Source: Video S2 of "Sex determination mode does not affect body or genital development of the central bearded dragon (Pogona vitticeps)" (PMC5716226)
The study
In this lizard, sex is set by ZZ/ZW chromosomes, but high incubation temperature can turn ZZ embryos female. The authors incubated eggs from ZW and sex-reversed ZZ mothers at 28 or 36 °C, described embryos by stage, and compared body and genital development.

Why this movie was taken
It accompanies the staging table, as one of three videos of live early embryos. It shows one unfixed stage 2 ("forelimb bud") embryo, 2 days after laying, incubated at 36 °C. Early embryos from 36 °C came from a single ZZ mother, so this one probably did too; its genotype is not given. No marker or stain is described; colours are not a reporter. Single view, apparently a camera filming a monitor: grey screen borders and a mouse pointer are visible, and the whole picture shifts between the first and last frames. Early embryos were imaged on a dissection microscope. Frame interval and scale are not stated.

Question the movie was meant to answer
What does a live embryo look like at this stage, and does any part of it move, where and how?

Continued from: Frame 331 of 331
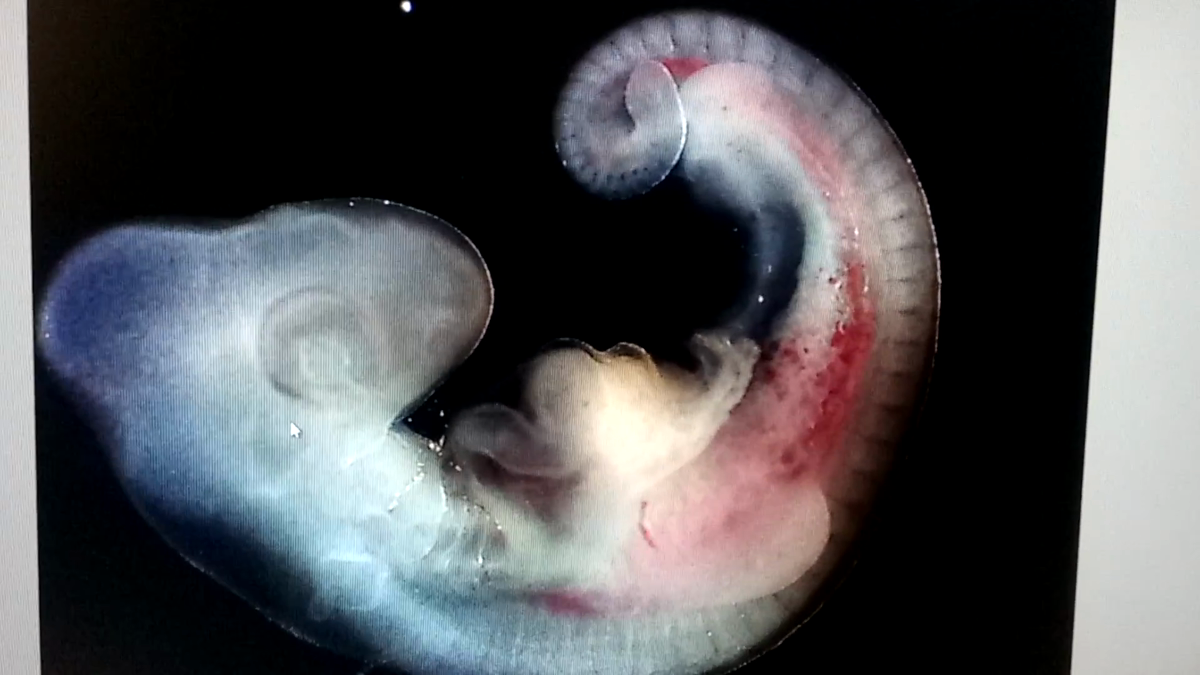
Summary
This embryo is building its organs while its heart already beats. Frame 1 shows swollen brain vesicles, a lightly pigmented eye, pharyngeal arches, a paddle-like forelimb bud, and somites running into a coiled tail. The looped heart hangs below the arches: a translucent limb, probably outflow, a greyer ventricle-like lobe, and a blood-filled space dorsal to them that is probably the atrium.

The heart beats seven times, with swings around frames 29, 76, 122, 170, 216, 264 and 312, or one every 47 frames with little variation. In each beat the flank-side end of the atrial space pales first. A few frames later the loop swings quickly toward the back by about a sixth of its limb's width and the arch-side blood space pales. The loop then returns slowly, and the atrial space darkens as it refills. A near-halt after frame 216 is probably a stall in the filmed picture, because the next beat comes on time. The swings do not weaken.

Flank blood keeps its place against the somites throughout. Head, trunk, limb bud and tail move essentially with the whole picture.

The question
The movie answers this well. Frame 1 shows what the embryo looks like: segmented trunk, early eye, digitless forelimb bud and coiled tail. One part moves, the looped heart, and it moves rhythmically. Both its arch-side limb and the ventricle-like lobe take part, and the probable order runs from atrium to loop. The frame interval is not stated; if playback were 30 frames per second and in real time, the rate would be about 38 beats per minute. No twitching of limb, trunk or tail and no travelling blood are visible. The volume pumped cannot be read, and one embryo cannot show an effect of temperature or genotype.

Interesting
1. Flank blood stays fixed while the heart beats regularly. It may have leaked or pooled after the yolk-sac vessels were cut. I am confident it does not visibly move, but unsure why. Filming embryos with intact yolk-sac vessels, then sectioning the flank with an endothelial stain, would separate leaked blood from blood held in vessels.

2. The arch-side limb swings quickly but hardly changes width, so it is unclear whether the fast phase is ventricular contraction or rapid filling by the atrium. The paling of the atrial space just before it fits filling, but the moving wall also covers that blood. High-speed calcium imaging with optical sections through the chambers would show which muscle contracts when.

3. Somites become smaller toward the tail tip while the forelimb is already a paddle. The tail may still be adding segments as limbs grow. The size gradient is clear; continuing segmentation is a guess. Somite counts across timed embryos, with staining for segmentation-clock genes, would test it, including at 28 and 36 °C.

